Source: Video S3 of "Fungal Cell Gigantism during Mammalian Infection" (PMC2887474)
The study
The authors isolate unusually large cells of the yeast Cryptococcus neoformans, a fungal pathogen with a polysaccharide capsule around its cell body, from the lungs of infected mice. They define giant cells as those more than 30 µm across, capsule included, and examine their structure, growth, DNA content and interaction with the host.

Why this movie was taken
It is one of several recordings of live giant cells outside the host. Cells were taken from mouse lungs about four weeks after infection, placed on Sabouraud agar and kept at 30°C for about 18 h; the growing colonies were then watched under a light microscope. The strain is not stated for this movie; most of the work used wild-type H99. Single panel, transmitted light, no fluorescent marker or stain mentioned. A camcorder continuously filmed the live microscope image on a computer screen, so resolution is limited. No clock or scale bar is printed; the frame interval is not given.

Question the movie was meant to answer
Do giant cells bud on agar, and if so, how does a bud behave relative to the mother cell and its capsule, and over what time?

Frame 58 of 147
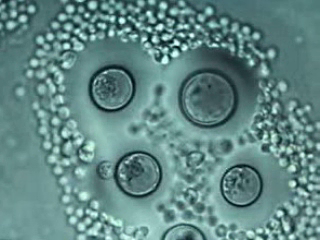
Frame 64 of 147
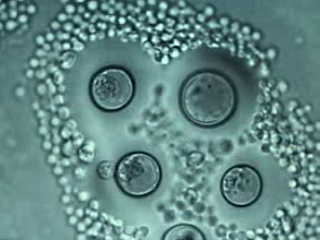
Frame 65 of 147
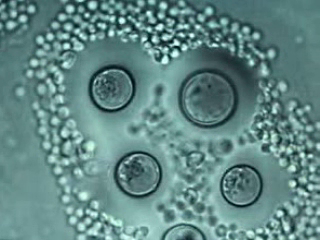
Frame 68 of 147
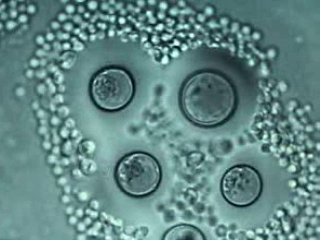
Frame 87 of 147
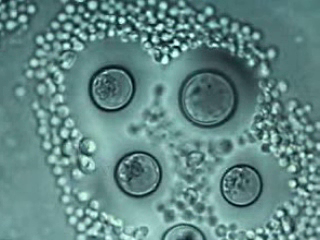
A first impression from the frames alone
Daughter leaves in one abrupt, nearly radial jump across the presumed capsule. Seen: after 64 frames against the mother's wall, the daughter crosses most of its own diameter in one step. Frame 65 shows one faint, elongated shape at an intermediate position, and the daughter is sharp at the halo edge by frames 67-68. The path lies close to the line from mother centre to bud. The mother and the rest of the field stay fixed, so this is not a stage shift. Inference: stored load (septal or wall turgor, compressed gel) is released when one last link or gel barrier fails. Growth cannot move an intact cell this way. A camcorder time gap is not excluded because no clock is shown.

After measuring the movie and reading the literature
Daughter yeast shoots out through mother's capsule
After sitting almost still against its giant mother, a daughter yeast cell moves outward by most of its own width within one video frame and then creeps on more slowly, an event the authors filmed for this purpose and already report.

The cause of the jump is untested here: no stain, mutant, osmotic shift or time-stamped high-speed recording exists for it. The jump itself is real.

A giant Cryptococcus cell in this field carries a daughter pressed against its wall. For 64 frames the daughter creeps outward by about half a pixel while the mother stays put. Between frames 64 and 65 it leaves: its best-matching position shifts 12.8 px, about 0.7 of its own diameter, within 5 degrees of the line from mother to bud. Only the bud and the rim cells it hits change; the rest of the field shows its usual frame-to-frame difference. The faint shape in frame 65 may be partly blur, averaging or compression.

A splice is unlikely. Far-field change across the step is within the movie's range, and the daughter goes on moving, slowing to 18.6 px by the last frame.

Release is abrupt in 3 of 4 events: this one and those in Videos S1 and S2. In Video S4, the same field before this release, another bud slides off gradually in two stages. Abruptness is therefore not obligatory, and playback rates could not be compared.

A bud that sits still, jumps, decelerates and shoves its neighbours is best explained by a stored load let go when a link or barrier fails. That is inference. A mutual push should move the mother the other way. This is clear in 1 of 4 events: in S1 the mother shifts 0.34 px and stays there. S2 is unreliable, with as much sideways as radial motion; S3 measures conflict at 0.00 to 0.11 px; S4 has no step. Septal stress, turgor, compressed gel and an outside pull are not told apart, and a pre-formed tunnel may ease the passage.

The source paper already reports the core finding. Its text gives under 0.08 s for crossing the capsule, under 0.01 s for Video S3, infers a motive force, and notes displaced neighbours. Figure 5C prints this event, faint intermediate included. Its Methods say the camcorder recording was real time, adopted because ordinary time lapse missed the release. A later paper conjectures a rocket-like protruding force (PMC7957021), and bacteria offer a millisecond separation precedent (PMC4999543). The quoted 20-50 m/h looks too high for the distance seen, if cell bodies are at most 30 um. Creep in S3, recoil in S1 and the gradual S4 release are small additions, one event each, not a new finding.

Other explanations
1) Recording gap or cut at 64-65: about 5 per cent. For: no clock in the movie and the original recording is unavailable. Against: Methods state continuous real-time camcorder recording; far-field change at frame 64 (2.79) is above the median (2.15) but within p5-p95 1.56-3.25; the bud goes on moving and slowing afterwards. 2) Stage, focus or codec making the move: under 3 per cent, since only the bud and rim neighbours move; the faint elongated look of frame 65 may well be blur, averaging or codec. 3) Passage along a pre-formed capsule tunnel (authors' suggestion): compatible and untested; it eases passage but does not by itself supply a push. 4) Pull from outside (surface film on agar, adhesion to neighbours): about 20 per cent; S1 recoil and pushed neighbours speak against it, lack of clear recoil in 3 of 4 events leaves it open. 5) Slow growth-driven sliding: unlikely for the three abrupt events, but S4 shows that gradual departure occurs in this assay.

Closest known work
Nearest: PMC2887474 (opened; the source): same event, same frames, same idea of a propelling force. It favours tunnels and does not name stored wall or gel stress in the passages read. Left over: post-jump creep (measured in 1 of 4 events), recoil (1 of 4) and the gradual S4 release (1 of 4). PMC7957021 (opened): C. neoformans budding ultrastructure; conjectures a protruding force from inside the mother, likened to a rocket launch, and cites Cordero 2013 and Zaragoza 2006 (neither opened); no release kinetics in the passages read. PMC4999543 (opened): millisecond mechanical daughter separation in S. aureus and Actinobacteria; sudden rupture as here, but bacteria, hinged sisters, no capsule to cross. PMC4478440 (opened, passages): capsule elasticity by optical tweezers; no release event.

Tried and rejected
Dense optical flow was too noisy to map neighbour displacement; the control pair also gave 5163 px of spurious flow. Whole-mother registration in S3 gave 0.07 px, not upheld in the farthest third. S2 recoil rejected as evidence: large tangential part and tile scatter. S4 mother drifts about 0.15 px without a step. S2 template tracking after release matched poorly (0.75-0.81), so projection progress was used instead. Logarithmic creep was fitted only in S3; S1 and S2 reach 0.97-0.99 of their change within about 10-18 frames, so long creep is not shown there.

